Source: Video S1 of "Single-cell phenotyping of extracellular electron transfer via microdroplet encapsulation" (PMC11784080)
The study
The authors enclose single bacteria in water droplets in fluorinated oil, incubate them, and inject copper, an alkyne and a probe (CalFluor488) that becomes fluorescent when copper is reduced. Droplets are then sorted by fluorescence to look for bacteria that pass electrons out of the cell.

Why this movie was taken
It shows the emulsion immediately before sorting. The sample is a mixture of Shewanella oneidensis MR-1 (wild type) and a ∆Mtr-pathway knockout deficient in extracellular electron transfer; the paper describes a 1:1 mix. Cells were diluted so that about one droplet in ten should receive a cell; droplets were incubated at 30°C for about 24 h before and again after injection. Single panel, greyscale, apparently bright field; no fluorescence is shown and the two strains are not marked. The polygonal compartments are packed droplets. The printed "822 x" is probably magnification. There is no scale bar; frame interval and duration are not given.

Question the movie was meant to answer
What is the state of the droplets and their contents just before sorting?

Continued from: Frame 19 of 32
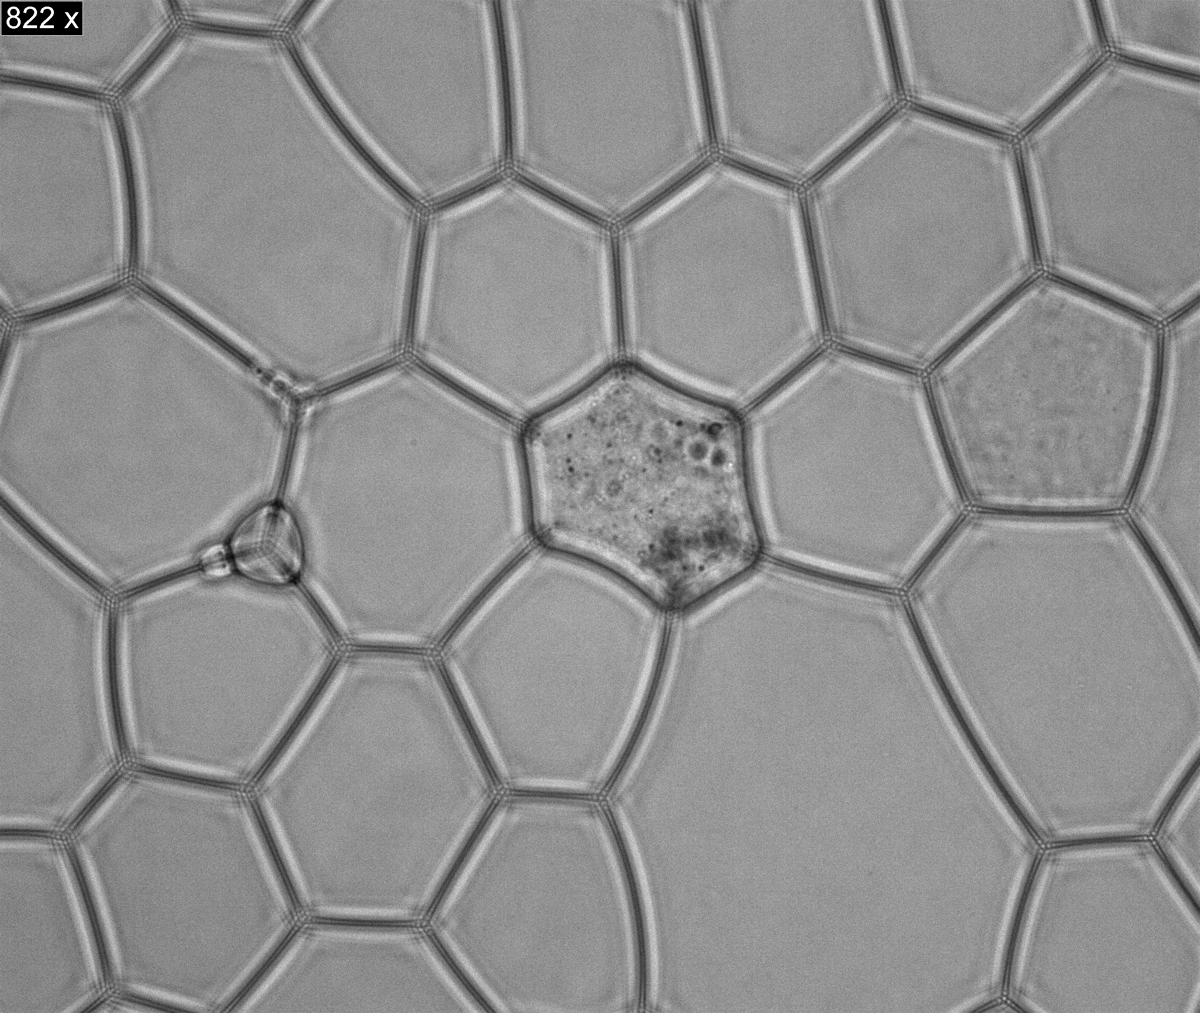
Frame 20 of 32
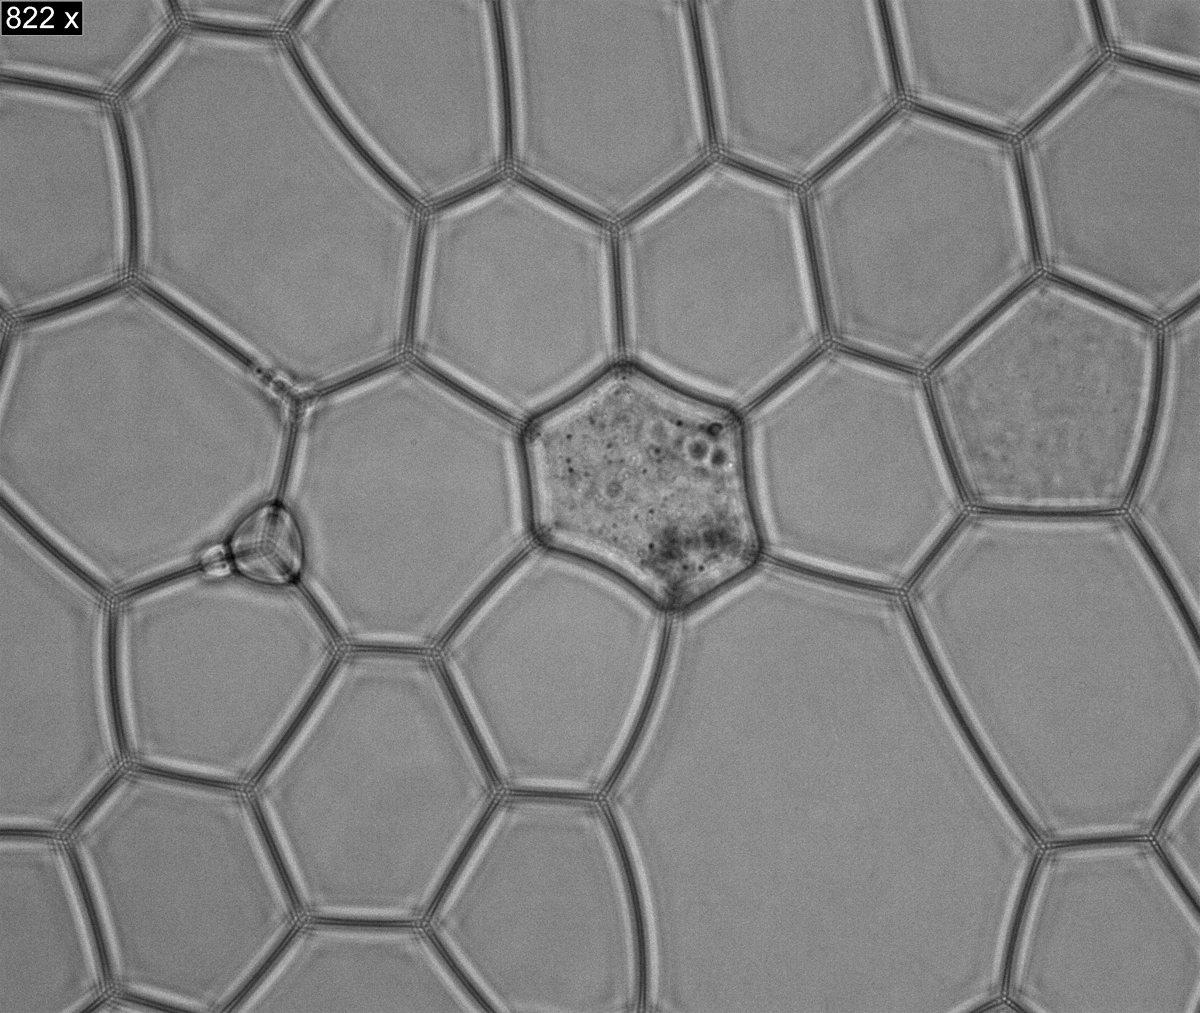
The cultures do not visibly change state over this step. In the central droplet the aggregate and rounded bodies stay in register while granules shift by about a tenth of their width, some changing contrast as particles moving slightly through focus would. The second droplet's coarse mottling is unchanged, with only small shifts of its fine specks.

The dark aggregate keeps its place in one corner of its droplet, so it is probably settled there or attached to the oil interface. If it is largely cells, its cohesion could come from adhesive surface polymers. In other work, *Shewanella oneidensis* MR-1 forms aggregates in oxygenated culture with calcium, so clumping need not mean damage by copper or a difference in the Mtr pathway. Copper-induced clumping or precipitation remains possible, and because no frame here predates injection, the movie cannot show whether the aggregate formed during growth or afterward.

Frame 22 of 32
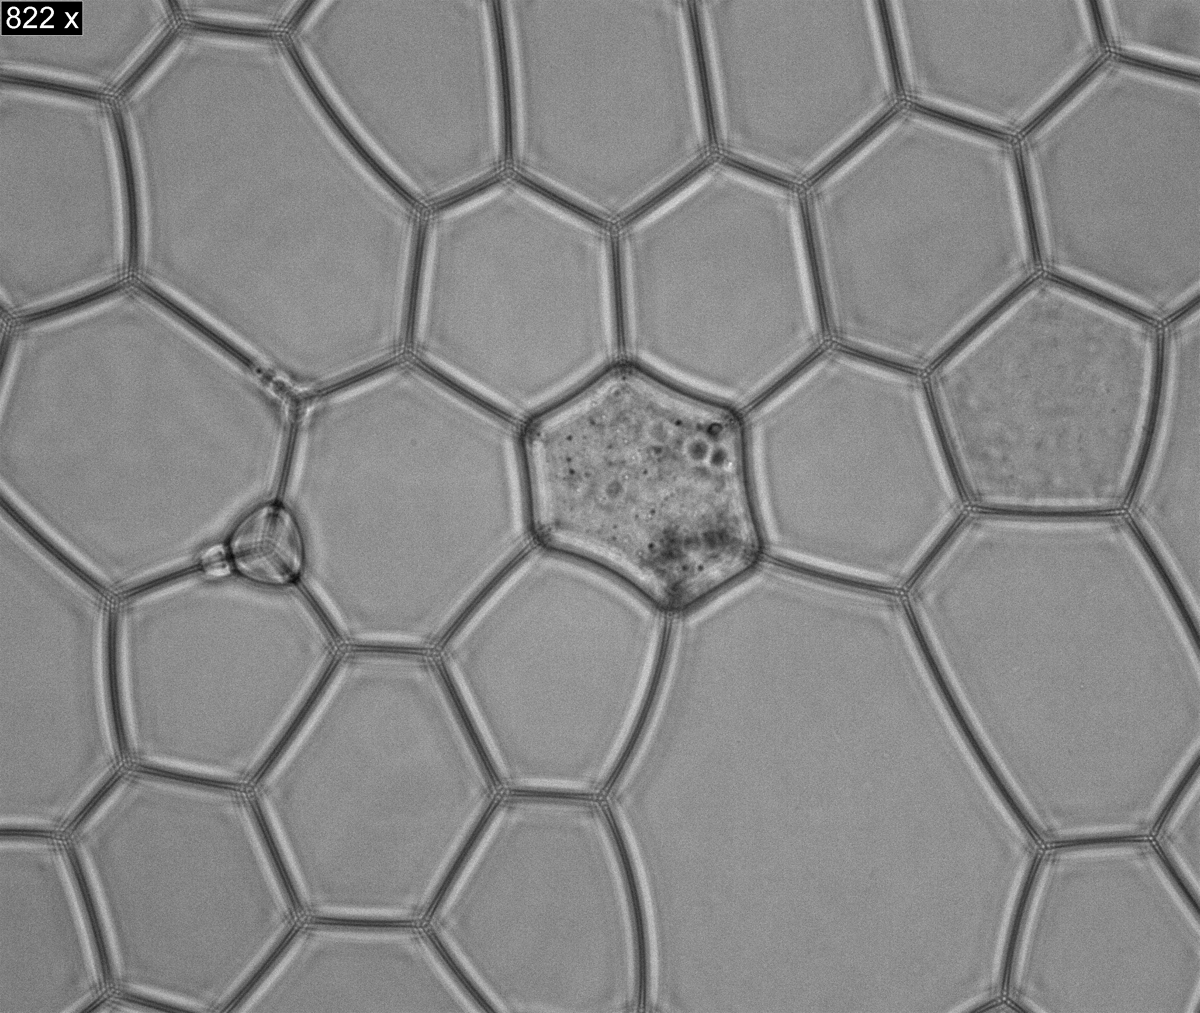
The cultures show small local changes over these frames but no growth, dispersal or merging. In the central droplet a dim rounded body comes into view between the paired bodies and the aggregate, and the corner body's dark centre turns paler so that it begins to look like a ring. Both changes fit objects shifting through focus. The aggregate and paired bodies stay in place, and the second droplet's coarse mottling holds while its fine specks shift.

Colonisation itself is not expected to separate the strains. The Mtr pathway exports electrons to outside acceptors but is not needed for aerobic respiration, so if oxygen was available during the incubation before injection, the knockout could have grown much as the wild type did. If each visible population came from one founder, seeding was 1:1 and both strains grow equally well, these two droplets have about an even chance of holding different strains and an even chance of holding the same one. The crowded and sparse droplets should therefore not be read as a wild-type and knockout pair. The coming fluorescence readout has to make that distinction.

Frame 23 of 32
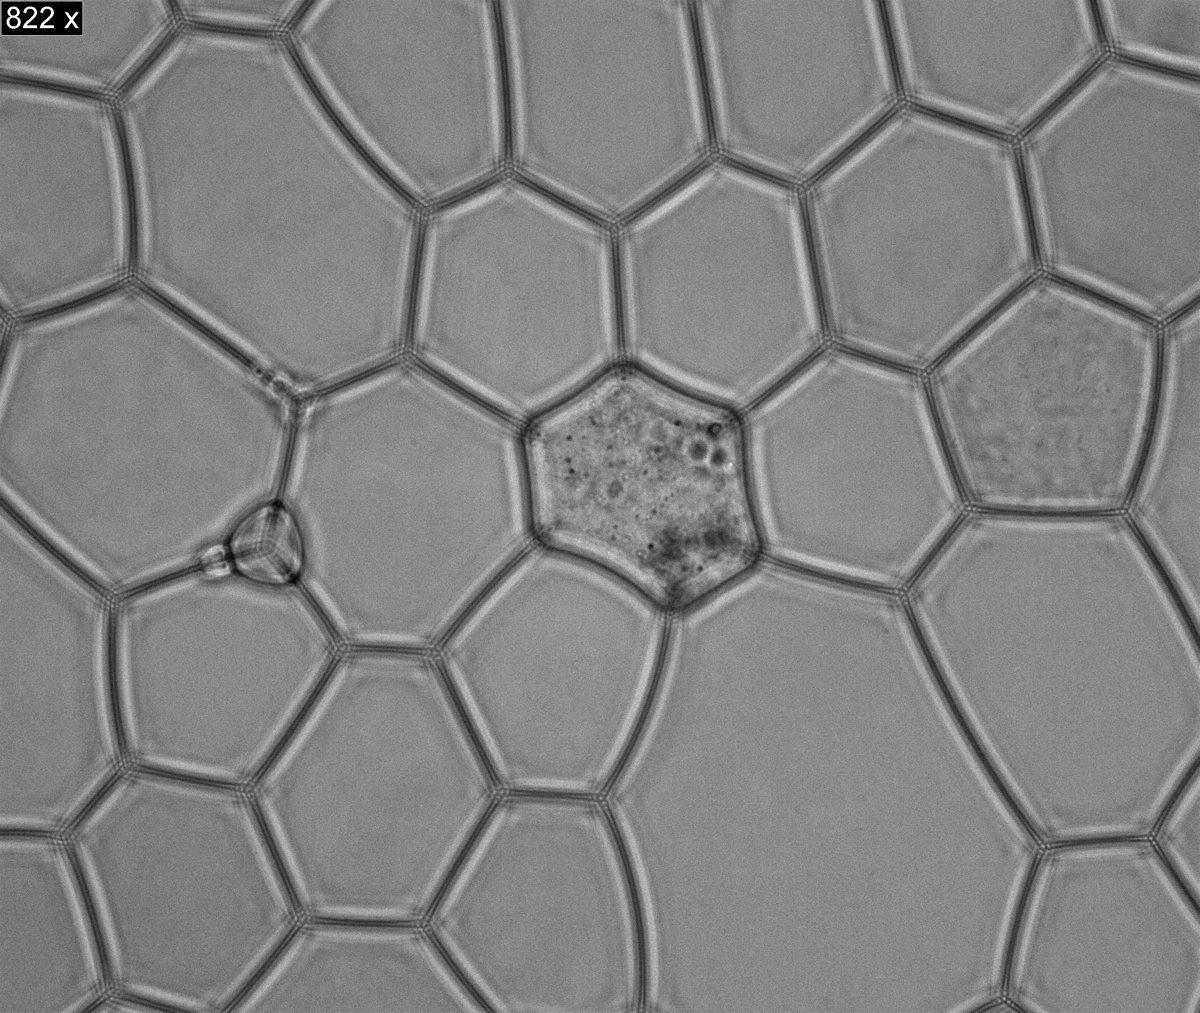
The cultures do not visibly change state over this step. In the central droplet the aggregate and most distinct granules stay in register, and one isolated rounded body looks darker and more compact without leaving its place, as a small shift through focus or a particle passing over it would produce. The second droplet's pattern is nearly unchanged, with nothing gathering at its walls.

That even spread says little about strain. In other work, *Shewanella oneidensis* MR-1 swims faster after touching metal oxide particles and gathers around them, and mutants lacking electron-transfer cytochromes fail to do so (PMC5789149). Dissolved copper offers no such surface, so even active wild-type cells might remain dispersed here.

A very faint speck in the clear droplet left of the central one is a mark in the optics rather than a missed cell, because it stays put while the whole emulsion drifts very slightly past it.

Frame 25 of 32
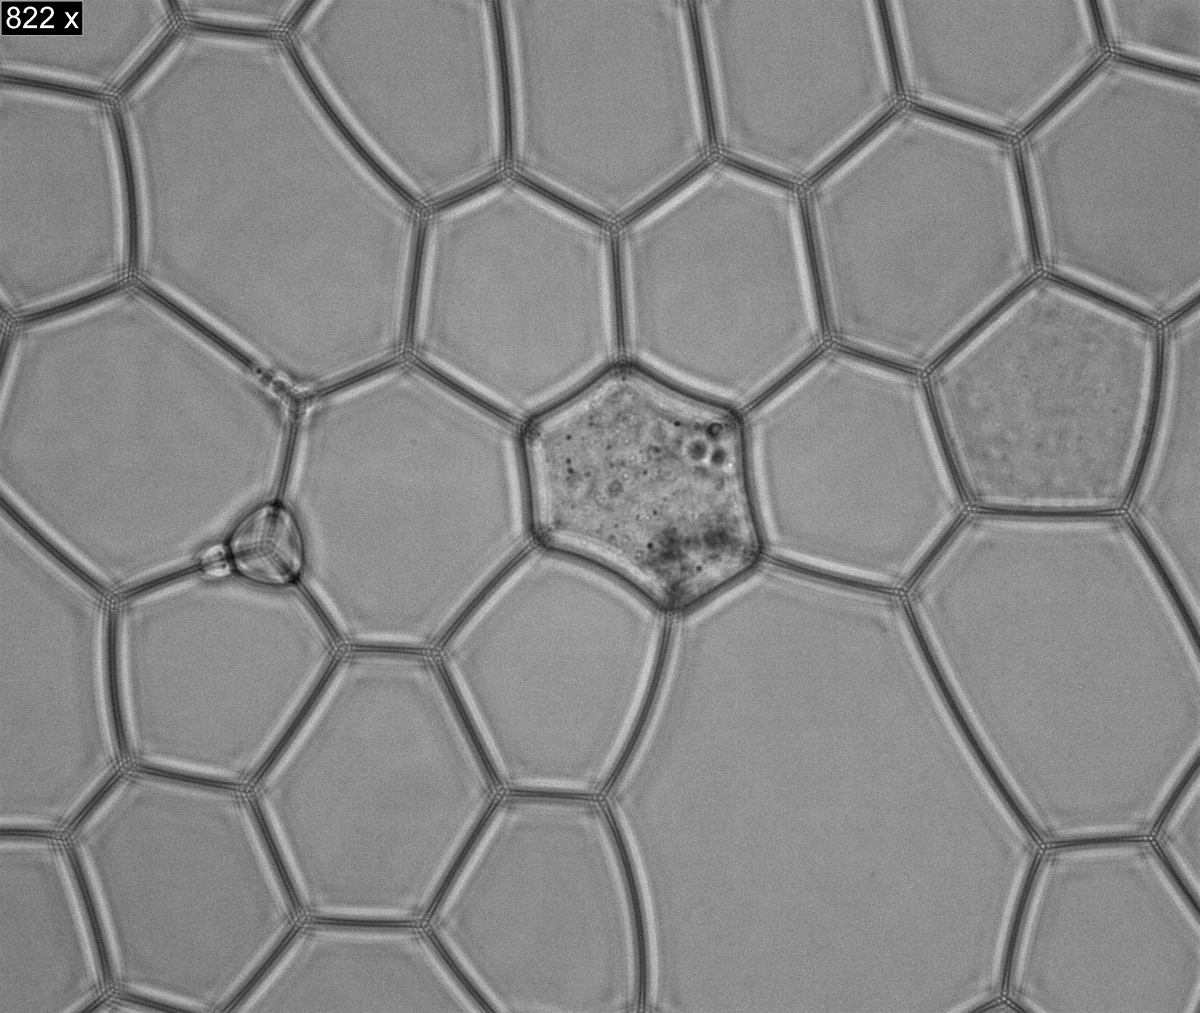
The cultures do not visibly change state over these frames. In the central droplet, the isolated rounded body that had looked darker is paler and more ring-like again without moving appreciably. Such a reversal argues against growth, division or lysis and fits a small focus shift or a particle passing over it. The aggregate stays in register, granules wander by a small fraction of their width, and the second droplet's coarse mottling holds.

Oxygen could affect the assay after electrons leave the cell as well as before. Dissolved oxygen can reoxidise Cu(I) to Cu(II), so probe activation depends on cells making Cu(I) faster than it is lost, unless ligands protect it. If the central population is alive and consuming oxygen, its Cu(I) would probably last longer than in the sparser droplet. Crowding could therefore raise the signal even without more electron export per cell, but these frames cannot show either oxygen or copper state.

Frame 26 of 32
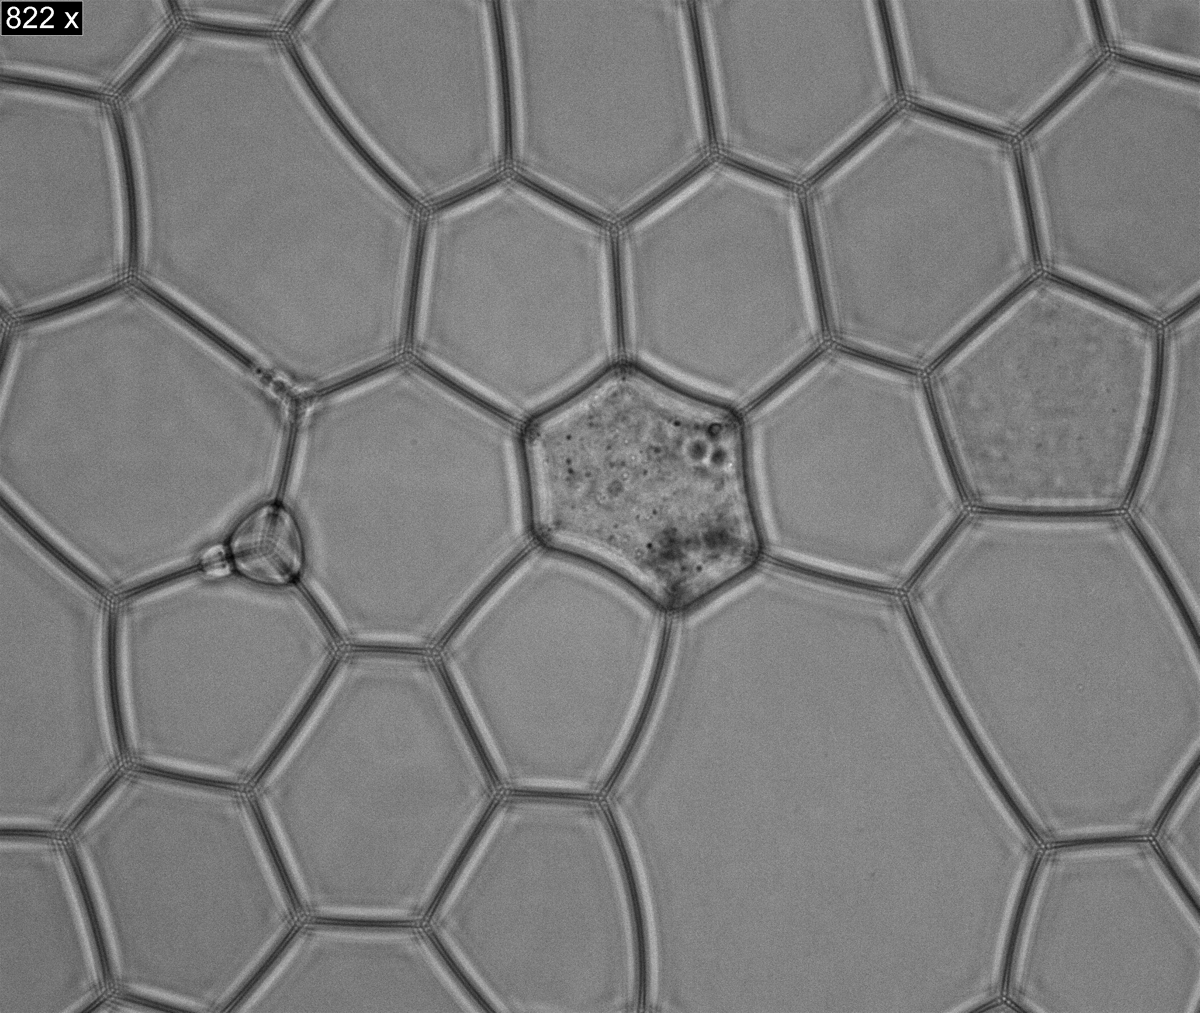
The cultures do not visibly change state over this step, one of the quietest in the movie so far. In the central droplet the aggregate, rounded bodies and granules stay in register, and the second droplet's pattern is practically the same as before.

The reaction that reports electron export could also harm the cells doing it. In other bacteria, copper is more toxic without oxygen, and Cu(I) inactivates iron-sulfur enzymes directly (PMC9040851). Active wild-type cells might therefore stress themselves as they make the catalyst, unless the copper is bound by ligands or pumped out. Probe already switched on would remain, so a bright droplet need not hold healthy cells at sorting. No lysis or loss of material is visible here, but dead cells can stay intact, so viability remains unknown.

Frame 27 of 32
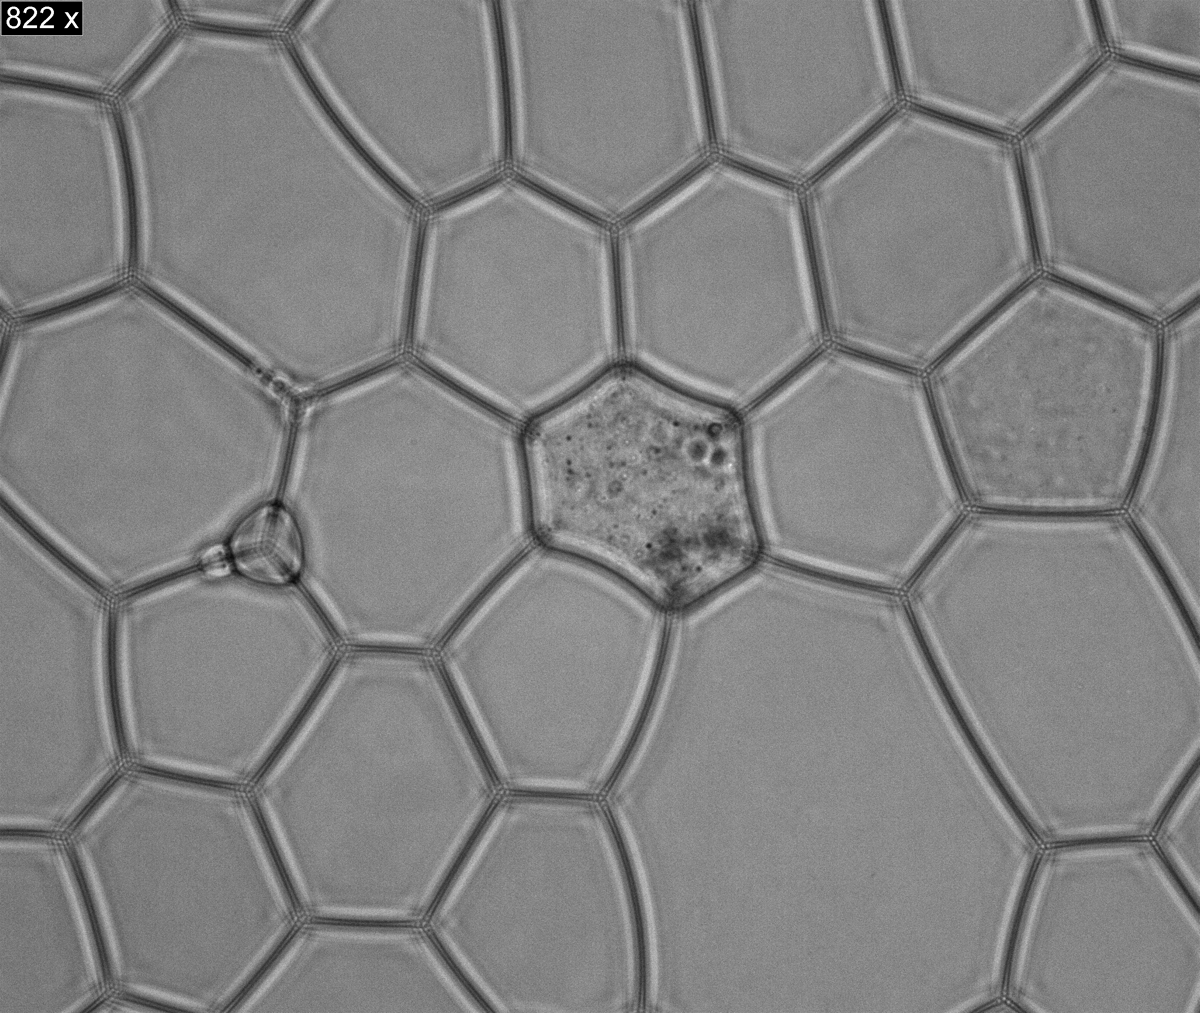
The cultures do not visibly change state over this step. In the central droplet the aggregate and rounded bodies stay in register while granules shift by about a tenth of their width, and the second droplet's pattern is nearly unchanged.

The tiny droplets lodged at junctions among clear neighbours also stay put, with no visible merging. If they formed before growth, their small volume makes a founder unlikely, because random seeding scales with volume. If they instead pinched off later, perhaps during injection, a fragment of a colonised droplet could carry away some of its clonal population and reagents. The largest shows no granular contents like the central culture's, so it gives no sign of such a loss, though a few cells could be hidden by the film edges crossing it.

